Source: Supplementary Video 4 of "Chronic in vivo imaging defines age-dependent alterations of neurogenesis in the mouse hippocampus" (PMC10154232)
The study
The authors label neural stem cells in the dentate gyrus of living mice and re-image the same cells and their progeny over weeks to months through an implanted window, comparing young (2 months) and middle-aged (12-14 months) animals.

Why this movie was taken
It is an example of how neuronal progeny are identified in the middle-aged dentate gyrus. Mice are Gli1-CreERT2; Rosa26-LSL-tdTomato. One tamoxifen injection switches on tdTomato in Gli1-expressing stem cells, and their descendants inherit it; a few pre-existing granule cells can also be labelled. Two-photon imaging under isoflurane; images in the study are collapsed z-stacks (5 µm steps). Single panel, grayscale apparently inverted, so dark should be tdTomato. The first frame is a title card; image frames carry the day (d), up to 74 days after induction. Intervals may be uneven. Scale bar 20 µm. The card says Figure 4b (cell trajectories), whereas the text cites the video with dendrite measurements, so the exact figure match is unsure.

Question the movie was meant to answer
Which labelled cells can be identified as newborn granule cells, and what, if anything, changes in their position and shape over time?

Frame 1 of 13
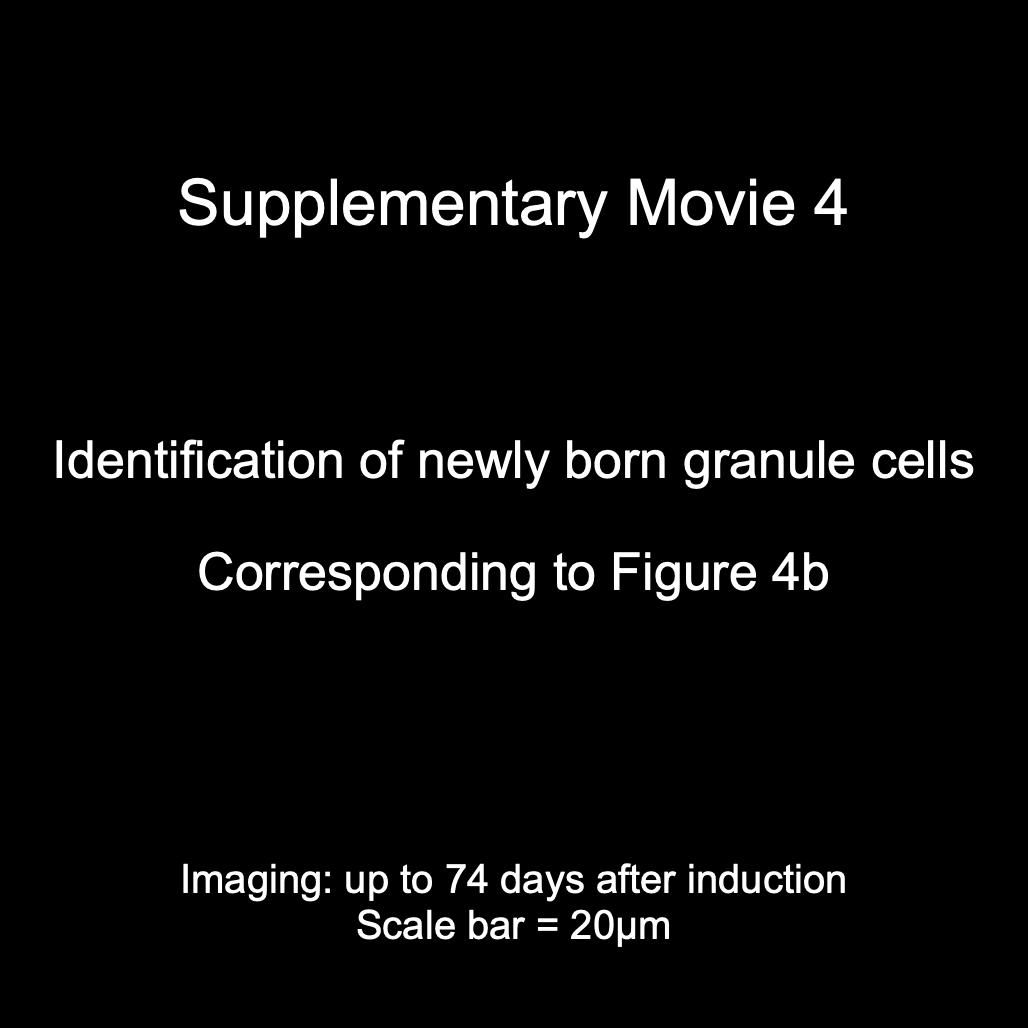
The system is the neurogenic niche of the middle-aged mouse dentate gyrus. Radial glia-like stem cells sit in the subgranular zone, at the inner edge of the granule cell layer, and most are quiescent at any moment. From other work, an activated stem cell can divide to give another stem cell or intermediate progenitors; these amplify, many daughters die within days, and survivors become granule neurons. Over several weeks a survivor extends a dendrite through the granule layer into the molecular layer, where entorhinal axons contact it, and sends an axon toward CA3. With age, activation becomes rarer and fewer neurons are produced.

Here, tamoxifen lets CreERT2 excise the stop cassette in Gli1-expressing stem cells, so tdTomato marks them permanently and passes to every descendant. Because some existing granule cells may also recombine, tdTomato alone cannot prove that a neuron is new. The stronger evidence is history: a cell absent early, appearing near a labelled stem cell or its dividing progeny, then acquiring a neuronal shape and persisting.

No tissue is visible yet: the card only announces newly born granule cells followed up to 74 days after induction, so the starting state of the stem cells remains unknown.

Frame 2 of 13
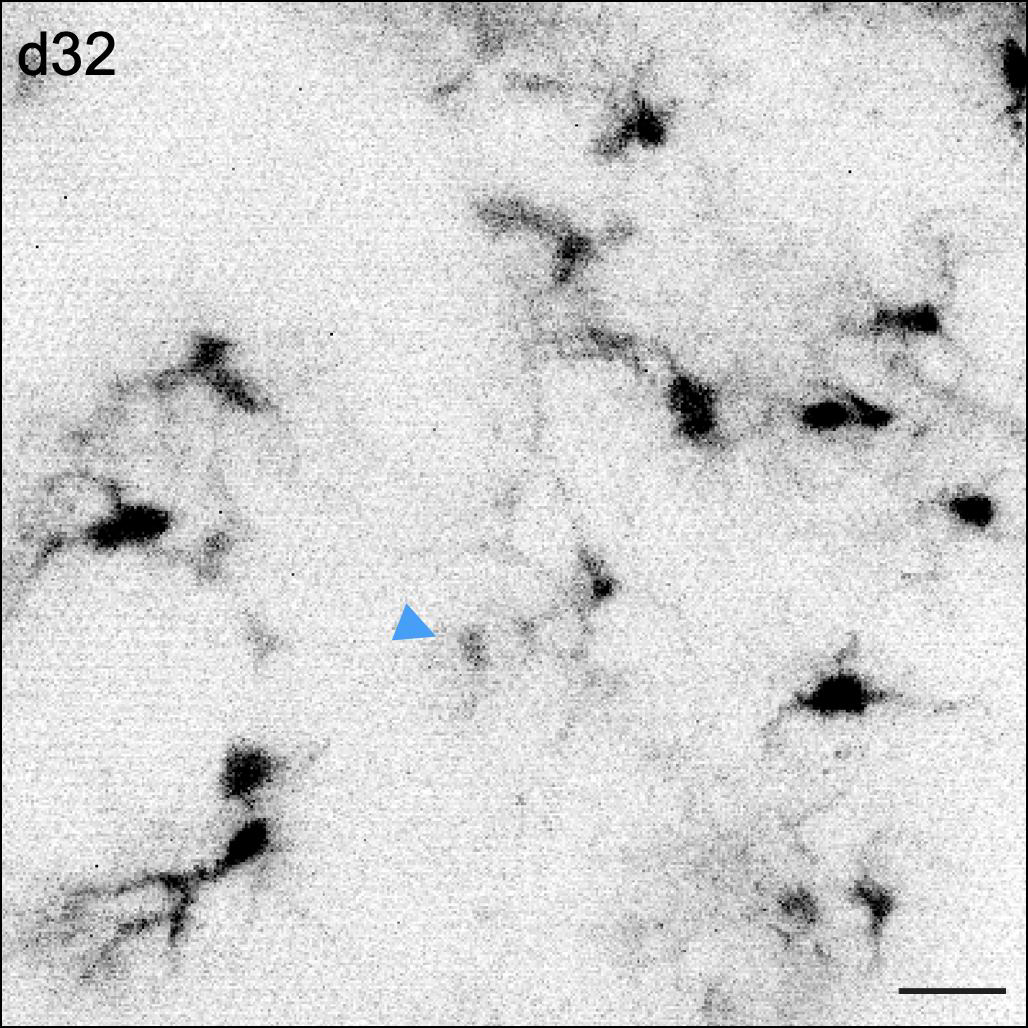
By day 32 after induction, Gli1-lineage cells are scattered through the niche as isolated cells and a few close neighbours, as expected from sparse recombination and limited clonal expansion. Their tdTomato-filled somata are roughly 8 to 15 µm across, and many bear short or fuzzy processes. Two touching somata could be sisters, but no division has been seen. One cell sends a thick process that splits into several branches over about 40 µm. It could be a granule cell dendrite or a stem cell's radial process, and the flattened stack does not settle which.

The arrowhead marks a faint, small tdTomato patch about 25 to 30 µm from a brighter labelled cell. It is probably the candidate the authors will follow, but a weak soma, an out-of-focus cell or part of a process would look similar here. Since the movie's first tissue view comes a month after induction, cells already present could have been born earlier or labelled directly, so later persistence and dendrite growth must provide the evidence.

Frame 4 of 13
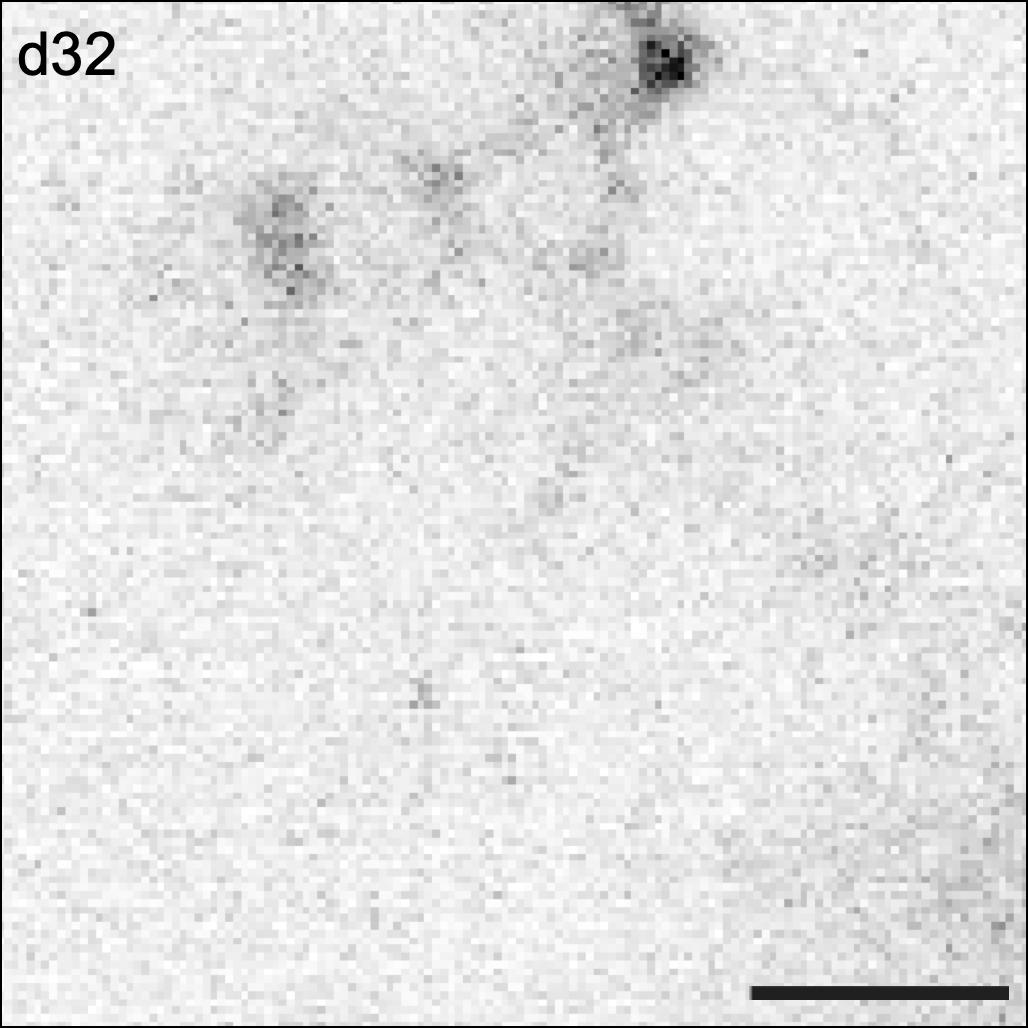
The system has not moved on in time: this is still day 32, now enlarged around the faint candidate and its brighter labelled neighbour, so the missing cells lie outside the view and have not died or migrated. The pair measure about 32 µm apart by this view's scale bar but about 27 µm by the overview's, so the two bars disagree by roughly 20%. Absolute sizes carry that uncertainty, while comparisons within the enlarged view do not.

The candidate is a weak, diffuse tdTomato patch roughly 6 by 10 µm, with no sharp soma edge. A faint streak lies some 12 to 14 µm below it, too weak to be called its dendrite. A second, fainter patch lies between it and the neighbour, whose own fuzzy processes extend toward this area. The candidate could therefore be a small immature cell, the edge of a soma mostly outside the imaged depth, or a piece of the neighbour's process. Its weak signal cannot distinguish these.

The tissue below the patches contains no clear labelled cell, which makes a useful baseline. If a compact tdTomato-filled soma later appears here and grows a dendrite, birth or arrival after day 32 becomes likely, although a shift in imaging depth would have to be excluded.

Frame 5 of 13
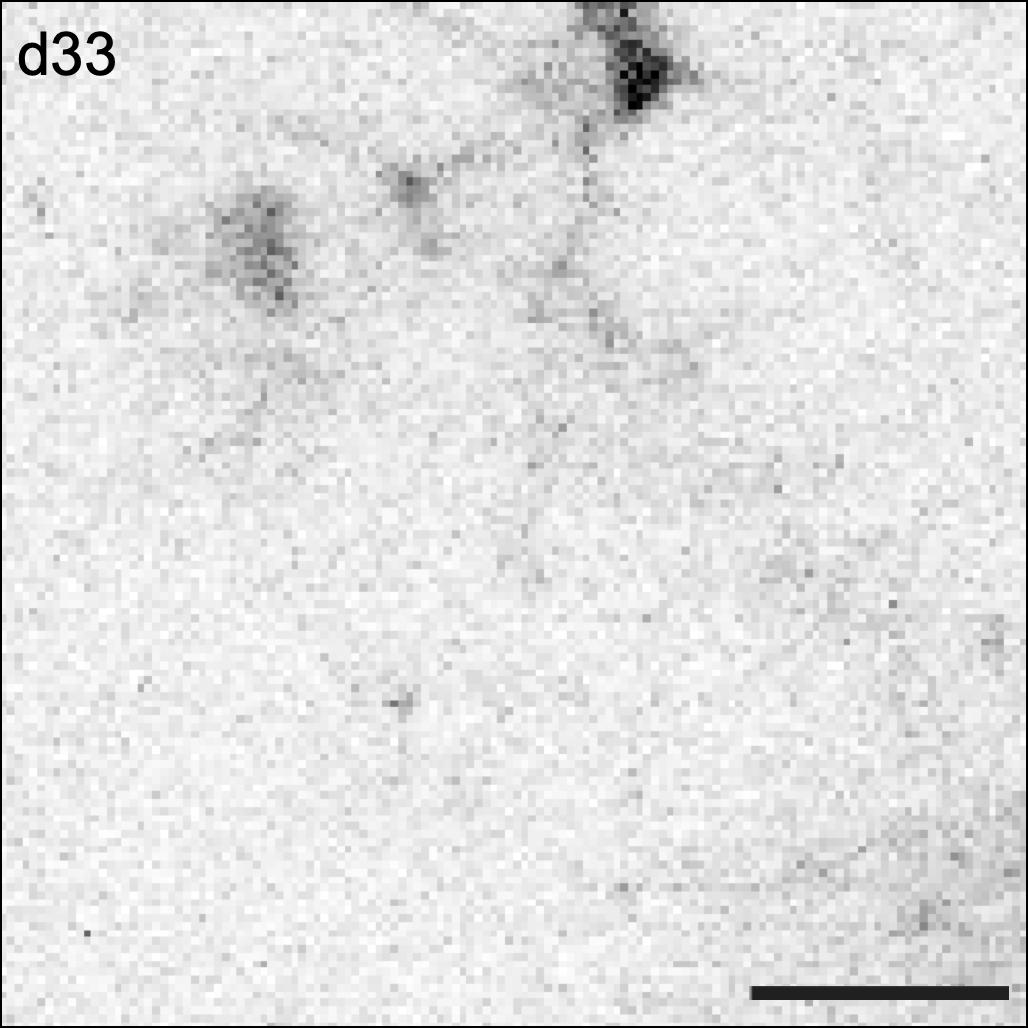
The candidate and its labelled neighbour both persist to day 33, with no division, loss or new soma visible. They stay about 33 µm apart and shift together by only 2 µm or so, which fits a small change in tissue alignment better than migration. Because the candidate's tdTomato patch, roughly 7 by 10 µm, reappears in the same place, it is a real labelled structure rather than noise, and it is large enough to be a small soma. Only faint strands lie below it, so it still has no convincing dendrite.

The neighbour's processes are easier to follow. One descends and appears to fork over some 20 µm, and another runs toward the intermediate patch, which makes that patch more likely to be part of this process than a separate cell. Traces of the same paths were already present on day 32, so better sampling of this depth probably reveals them, rather than a day of growth.

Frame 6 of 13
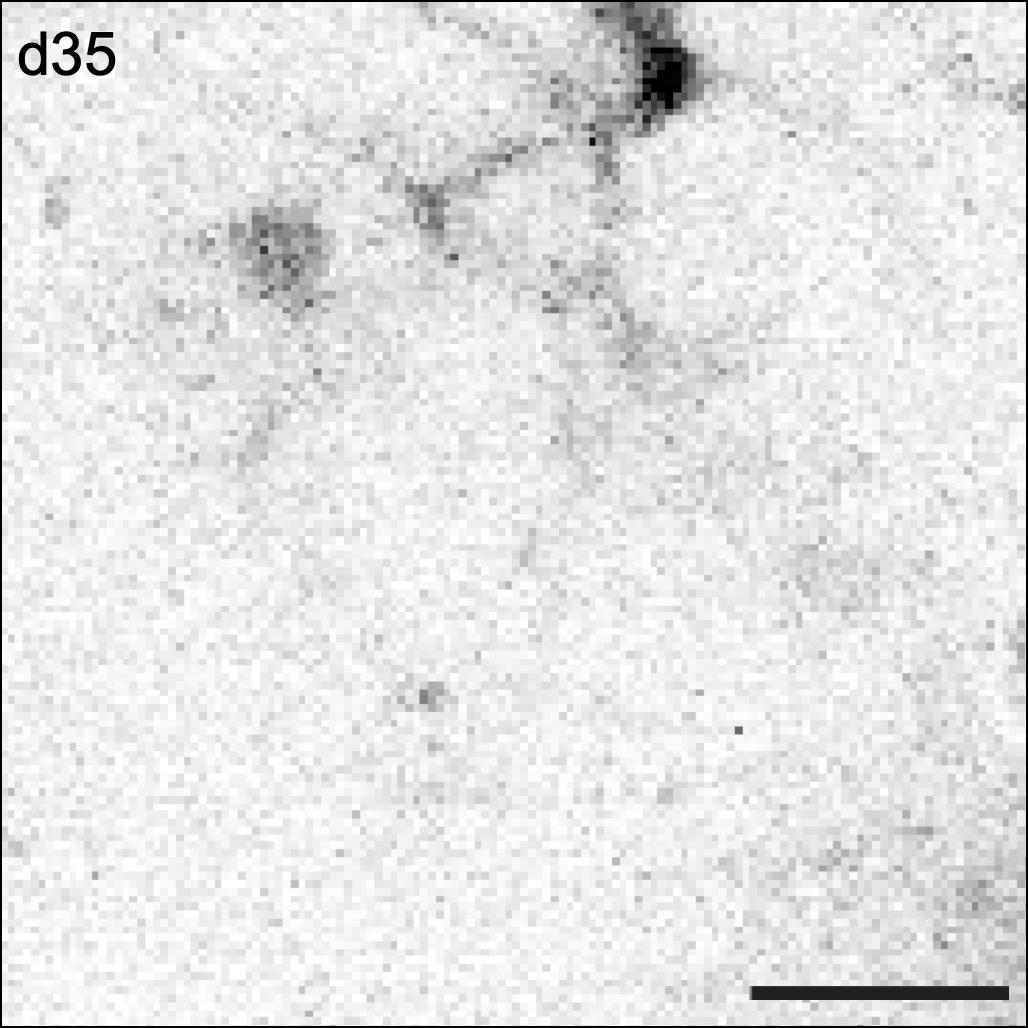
The lineage looks stable over these two days: the candidate and its neighbour both survive, neither divides, and no new soma appears. They remain about 33 µm apart after a shared shift of nearly 2 µm, so neither cell is clearly migrating relative to the other.

The candidate's tdTomato now fills a rounder patch about 7 to 8 µm across, which strengthens the case for a small soma. Its dimness could mean low reporter content or a cell body partly outside the imaged depth. A faint streak lies roughly 12 to 15 µm below it, close to strands seen on day 33, but the gap between them prevents calling it the candidate's dendrite.

The neighbour's lateral process can now be traced for about 16 µm to the intermediate patch, where it appears to branch, so that patch is very probably a branch point rather than a separate cell. Since the path was already partly visible, clearer sampling explains this better than new growth.

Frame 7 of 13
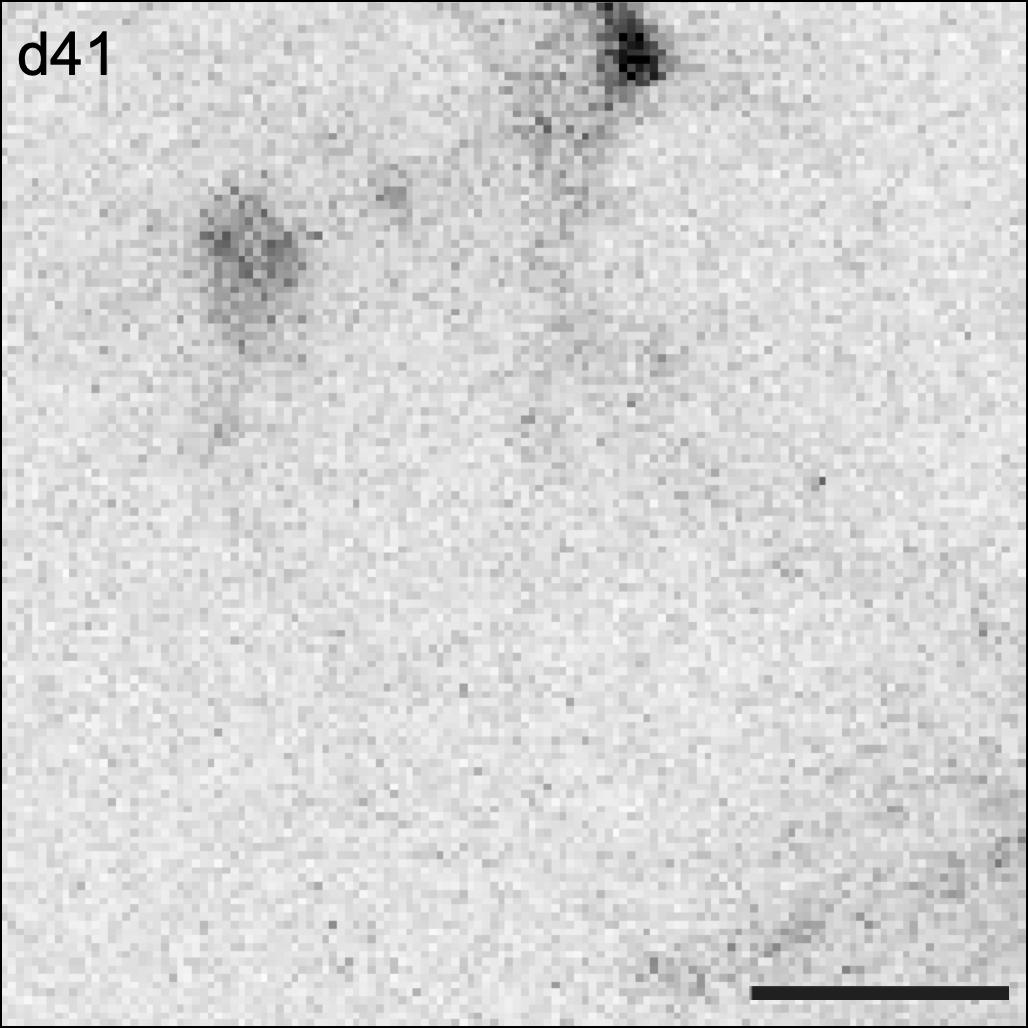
The candidate survives another six days and can now be read more plausibly as a polarised cell, as a young neuron with a first dendrite would be. Its tdTomato patch, about 8 µm wide, tapers downward over roughly 12 µm, toward the faint streak seen on day 35. The streak has stayed about 14 µm from the soma and is no stronger than it was then, and weak signal lay in the same place on day 32. The two probably belong to one cell, but this interval gives no evidence that a dendrite has begun or lengthened.

The neighbour also persists, about 33 µm away. Both cells share a sideways shift of about 2.5 µm, and the small remaining difference between them is too slight to call migration. The neighbour's lateral process has lost about half of its day 35 contrast, returning to the level of days 32 and 33, while its presumed branch point remains in place. With a higher background and probably a different sampled depth, this is weak evidence for retraction. No division or new soma is visible.

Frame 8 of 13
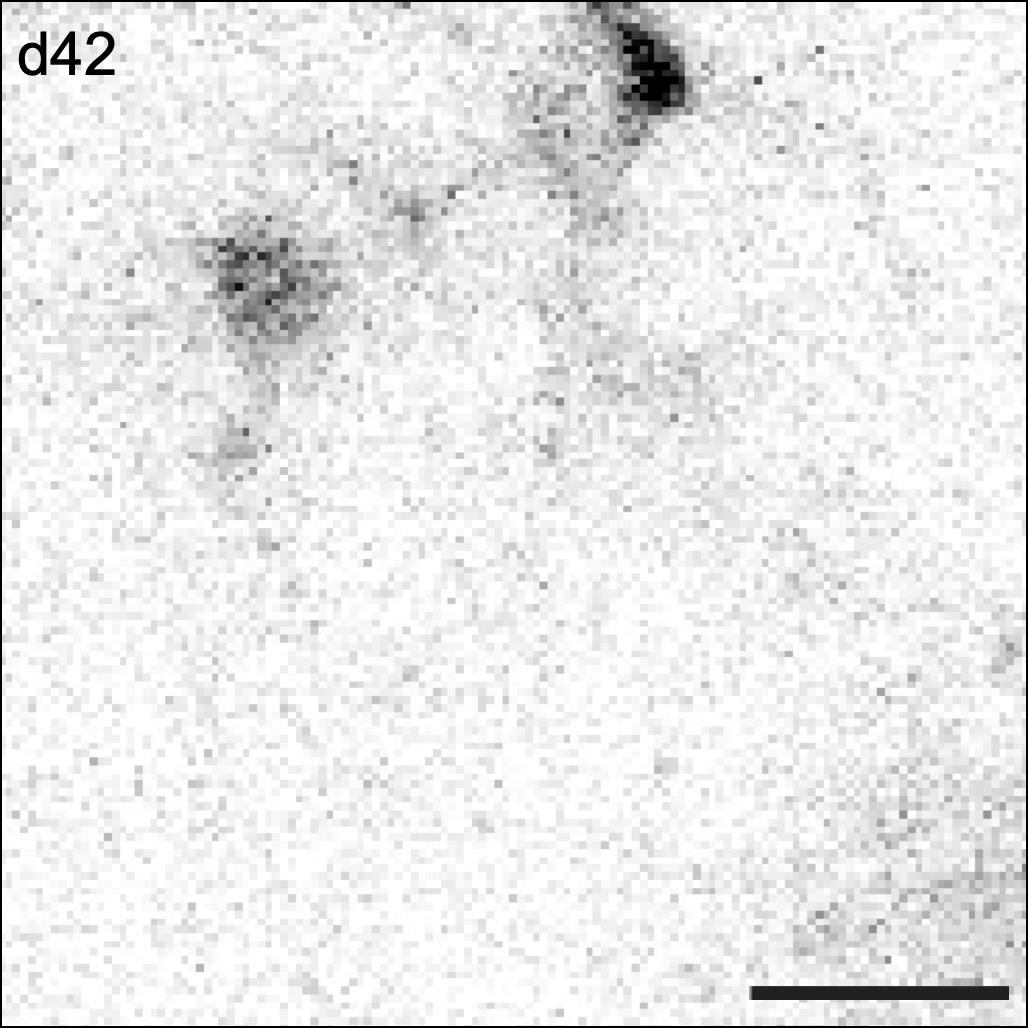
The candidate now looks more convincingly like one polarised cell. Its tdTomato-filled soma, about 8 to 9 µm across, narrows into a faint process that can be followed almost continuously to the patch about 13 to 14 µm below. That patch has kept its distance from the soma since day 35, so the process was probably there already and is simply better resolved now, with no measurable lengthening overnight. A short, unbranched process from one pole would suit an immature granule cell's first dendrite, but a glial or progenitor process remains possible.

The neighbour's lateral process is traceable again to its branch point, so its fading on day 41 was a loss of visibility and not retraction. Soma, branch point and candidate all shift together by 2 to 3 µm, and the cells stay about 34 µm apart, so neither is measurably migrating. No division or death is visible. With lower background today, the stronger candidate signal cannot be read as more tdTomato.

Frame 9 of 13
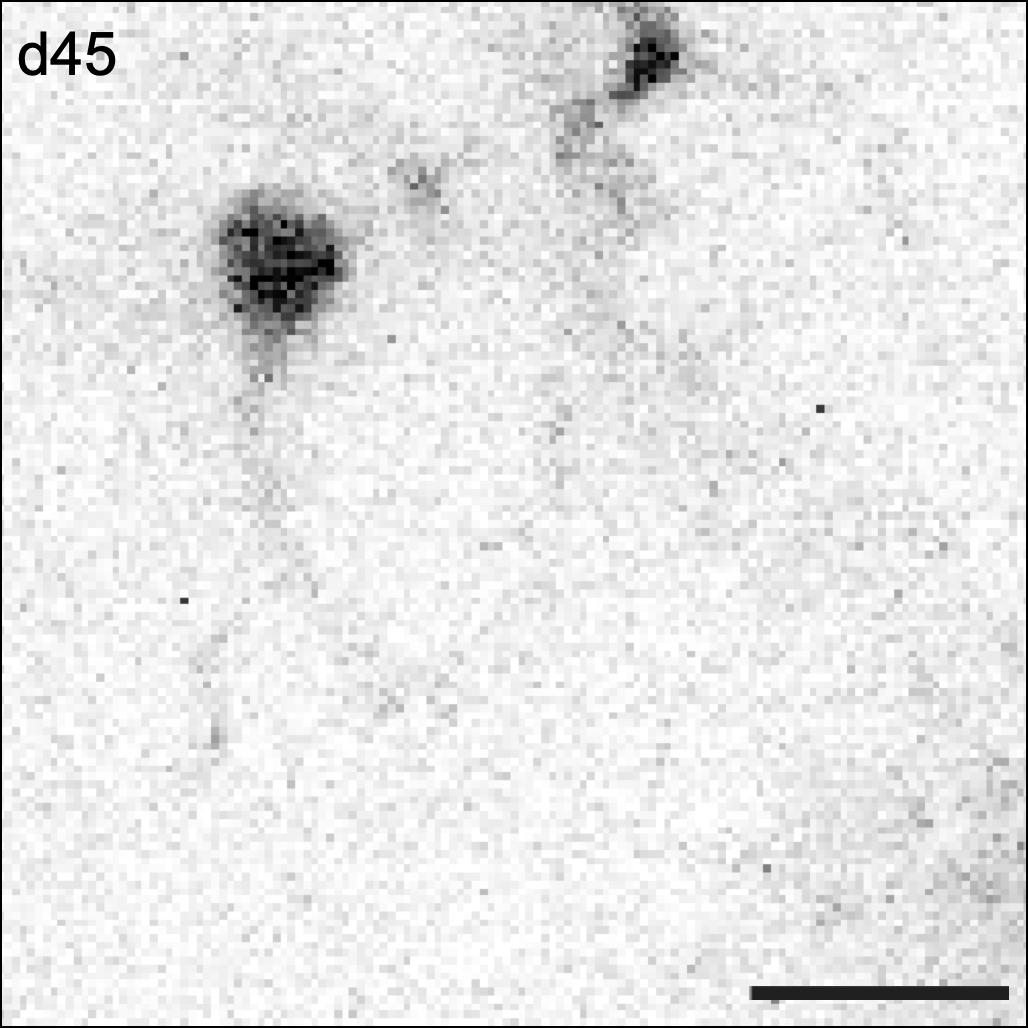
The candidate now reads clearly as a separate, polarised cell, most likely a young granule cell with a primary dendrite. Its tdTomato-filled soma is dense and well bounded, about 10 µm across, with a broad base tapering into one process. Faint signal continues roughly 25 µm from the soma centre, past the day 42 patch, which was therefore probably a point along the process and not its end. Fragments farther down could be branches, but their connection is not visible.

In other work, newborn granule cells can extend dendrites by several micrometres a day, so real growth over three days is plausible. Stronger reporter expression could also reveal existing processes. However, the neighbour looks weaker and its lateral process has faded again, so a depth shift favouring the candidate probably contributes.

The candidate and the neighbour's branch point share a shift of about 2 µm, so the candidate's migration is not evident. No division is visible.

